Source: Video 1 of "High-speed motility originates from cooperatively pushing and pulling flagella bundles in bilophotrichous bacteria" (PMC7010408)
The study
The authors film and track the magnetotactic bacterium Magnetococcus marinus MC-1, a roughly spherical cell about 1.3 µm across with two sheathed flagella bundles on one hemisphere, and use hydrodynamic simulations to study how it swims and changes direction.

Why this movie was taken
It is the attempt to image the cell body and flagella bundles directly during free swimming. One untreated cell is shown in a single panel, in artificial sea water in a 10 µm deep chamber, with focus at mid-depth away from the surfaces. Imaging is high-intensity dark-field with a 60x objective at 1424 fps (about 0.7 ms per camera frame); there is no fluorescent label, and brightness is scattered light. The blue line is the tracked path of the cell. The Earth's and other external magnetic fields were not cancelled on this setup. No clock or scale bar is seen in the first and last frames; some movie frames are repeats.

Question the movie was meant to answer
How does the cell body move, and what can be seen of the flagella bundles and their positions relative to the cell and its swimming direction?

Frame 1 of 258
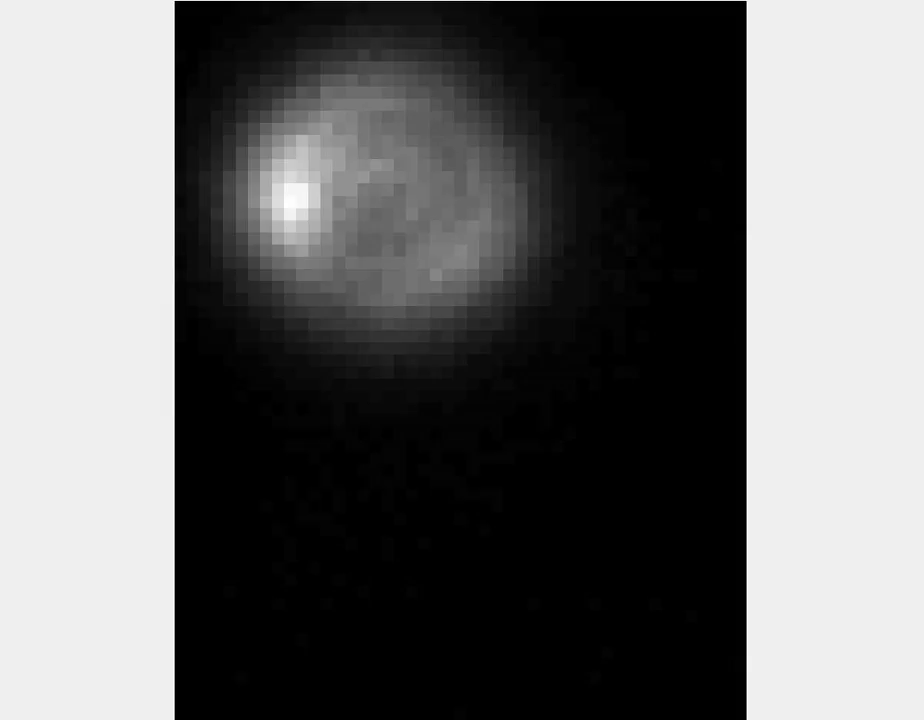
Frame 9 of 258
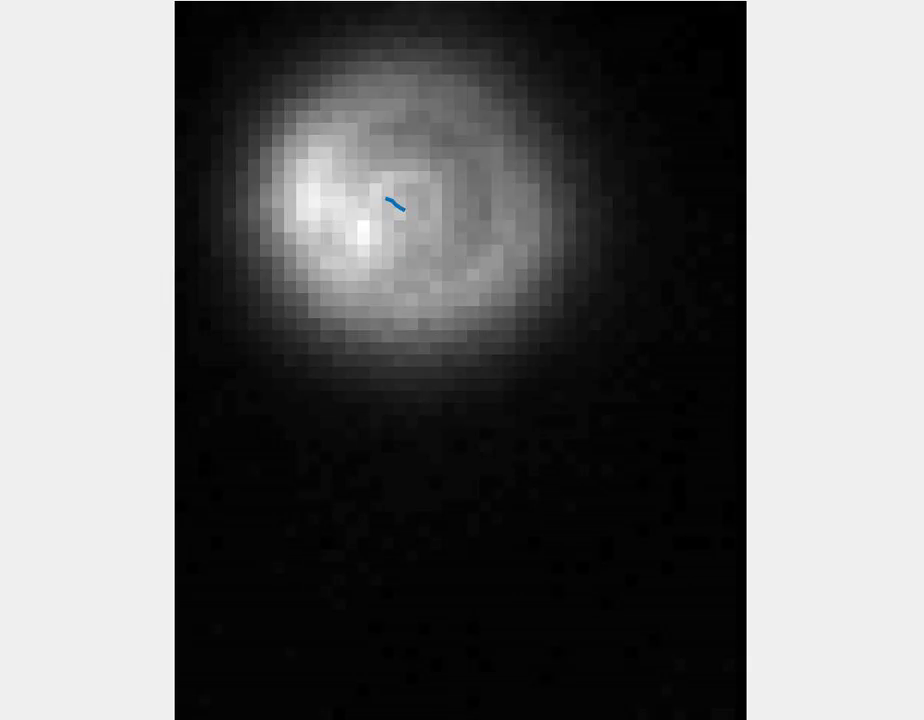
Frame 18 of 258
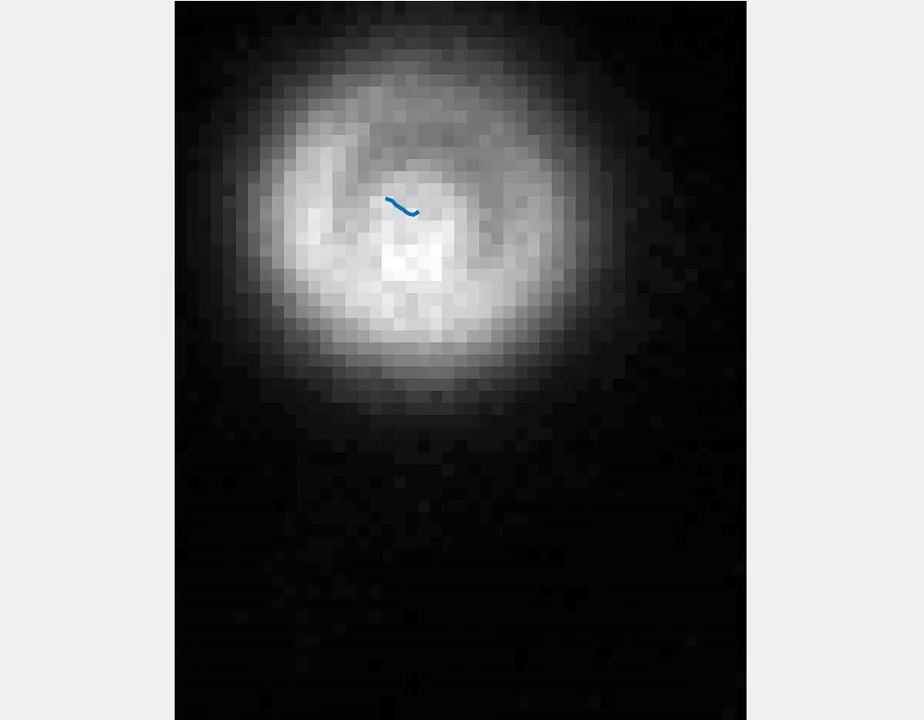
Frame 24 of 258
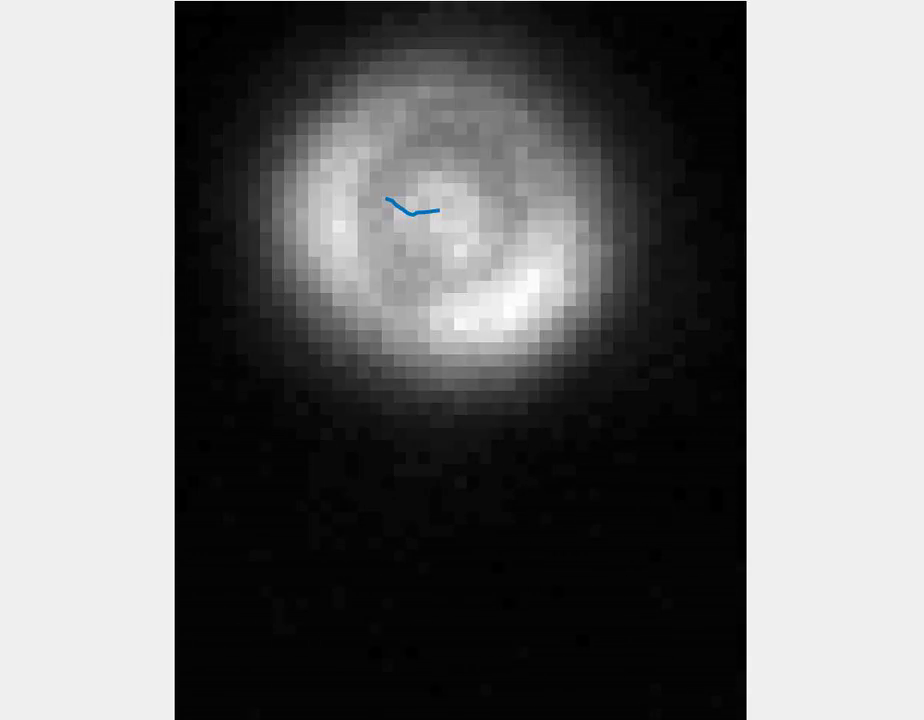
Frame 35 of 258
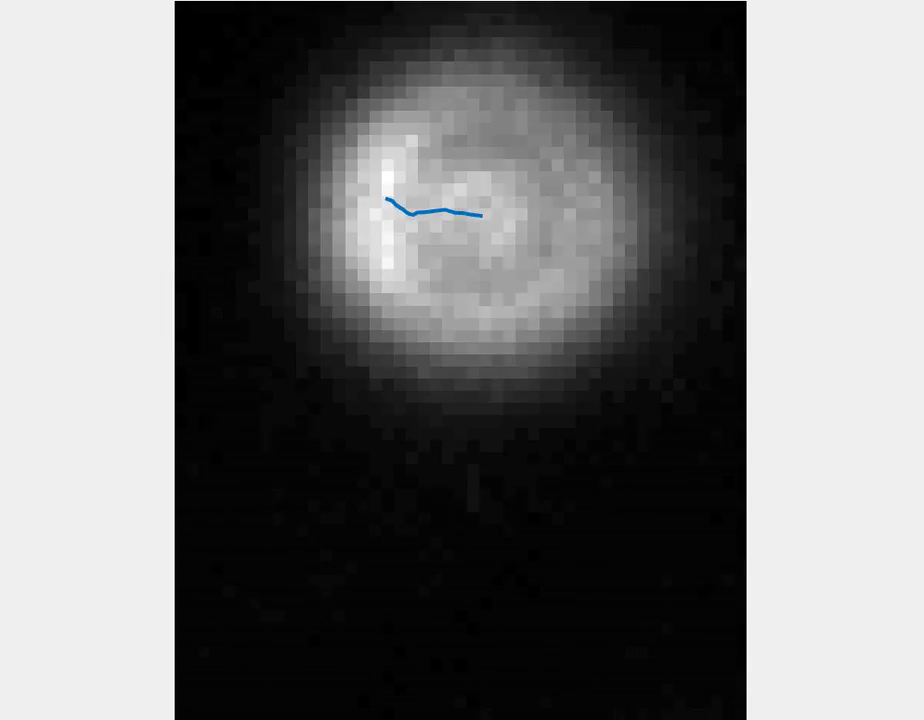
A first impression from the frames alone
Two different structures about half a turn apart may alternate, making the true body spin about half as fast as the crossings suggest. Seen: crossings of the face begin about 9-13 ms apart, but successive passes are not identical. The first pass (about frames 1-24) is a diffuse double lobe that ends on the lower leading rim. The second (about 41-60) is a compact intense spot that ends on the upper rim. The same alternation returns later: about 168-183 ends on the lower leading rim, and about 206-221 starts as a compact spot and ends on the upper leading rim. The only structure followed continuously, the bulge of frames 111-133 that probably reappears as the knob at 155, sweeps at a rate that would need roughly 22-27 ms per turn, about twice the crossing interval. Inference: two unlike structures at different latitudes, such as the two bundle bases, or one bundle and the magnetosomes, would explain both the alternation and the factor of two without a change in spin rate. The notes favoured one returning structure and 80-100 turns per second; this reading gives roughly 40-45.

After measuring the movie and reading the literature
Two spots alternate; cell turns about 45/s
In the one fast-swimming magnetic bacterium filmed, the bright spots crossing the cell fit two structures that take turns in view, so the cell probably turns about 45 times per second and not the 80-100 suggested by counting crossings.

First, the limits. This is one cell followed for 1.6 cycles. No label and no second recording exist to test what the spots are, and my own detections alone do not settle the turning rate: two points at 46/s fit at 0.90 px, two points at 85/s at 1.01.

The observation holds. Among 121 distinct camera frames, a diffuse pass to the lower right rim is followed by a compact pass to the upper rim, then a knob that climbs the face and travels round the margin. All three recur once, about 53 ms later; like passes differ by 1.2-3.3 px and the diffuse and compact kinds by 5.9-8.0. Some of the difference in sharpness is defocus and display scaling. The knob sweep is confirmed by my own rim detector at about 24.6 ms per projected turn on 11 frames, but I cannot see the knob for about 44-49 ms.

The interpretation is right in part. Nothing returns to its place after 9-13 or 22-27 ms; the return is at 53 ms. A fixed axis fits poorly. With a precessing spin axis, one labelling of 32 stands out, ABAABA at 1.40 px against 2.69 for the next, so the order is not strict alternation. It gives 46.7 turns/s (bootstrap 45-48), and two points beat one in predicting 5 of 5 held-out passes. Against this, scrambled data also give a median near 45/s: the rate mostly reflects spot speed within a pass, and is not proof of alternation. Two of 216 scrambled sets fitted as well in one test and none of 45 in a better-searched one. The crossings-based 80-100/s is disfavoured on all picks (about 4 px), but those picks are the authors' semi-automatic dots. If the spots are flexible bundle sections, their motion need not equal body spin.

The source paper already plots the alternation: Figure 4B names the passes Flagellum 1 and 2 exactly as the best fit does, and the text gives the 52 ms period. I found no turning rate and no angle between the spots. What is left is modest: a rate near 45/s, and spots fitted nearly opposite each other although the bundles are described on one hemisphere.

Verdict: alternation real and published; rate probable, in one cell; cause and identity untested.

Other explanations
1. One scatterer, 80-100 turns/s, about 7%. For: recurrence 0.21 at 11 ms; blind one-point fit 1.38 px at 91/s. Against: about 4.2-4.5 px on all picks near those spin rates; one-point fits fail all 5 held-out passes.
2. Two structures but 80-100 turns/s, about 5%. For: blind-only 1.01 px at 84.7/s. Against: 3.98-4.03 px on all picks.
3. Slow turning, about 19-36/s. For: exact 53.4 ms return. Against: fixed-axis fit near 52 ms is 4.27 px; precession with about one spin per helix gives 2.85 px at 35/s. About 8%.
4. Fixed axis with a 22-27 ms turn, the reader's literal model: best rms 3.75 px at 25.7 ms, no return at that lag. About 5%.
5. Flexible bundle sections moving relative to the body, so spot motion is not body spin. The 1.40 px rigid fit argues against large relative motion but cannot exclude it. About 20%; the main doubt.
6. Defocus or scaling alone makes A and B look different: explains sharpness, not endpoints. About 3%.

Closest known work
Nearest: PMC7010408 (opened; the source). Same: two alternating structures, same labels, same 52-53 ms cycle. Left as new: a turning rate of about 46/s from a rigid fit with precession, and the near-opposite placement. PMC6356978 (opened at passages): theory of two-flagella swimmers; computes body rotation and says separating the flagella lowers it; states no measurements of flagellum orientation in swimming MO-1 or MC-1 were known to its authors. PMC7175107 (opened at passages): review of MO-1 and related cells; no body spin rate in the passages read. PMC5711944 (not opened, listing only): push/pull/wrap in Pseudomonas putida, different organism.

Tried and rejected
Fixed-axis rotation with one, two or six points: at best 3.24 px even with six free points. Coarse precession grid: n=+3 1.65 px, n=-3 2.10. Spin profile: n about 2 and 2.5 give 2.63 and 2.66 px at 48.5 and 42/s; n about 5-6 gives 3.98-4.03. The first hold-out of B1 found only a poor local minimum (train 2.68 px); with more starts train 1.39, test 1.94. Small-helix peaks in velocity at 9-10.75 ms are near the crossing interval; no link shown. My first statement that the fit contradicts the paper's once-per-helix wording was too strong and is withdrawn. Mirror ambiguity leaves handedness undetermined. Video 4 was viewed, not measured.

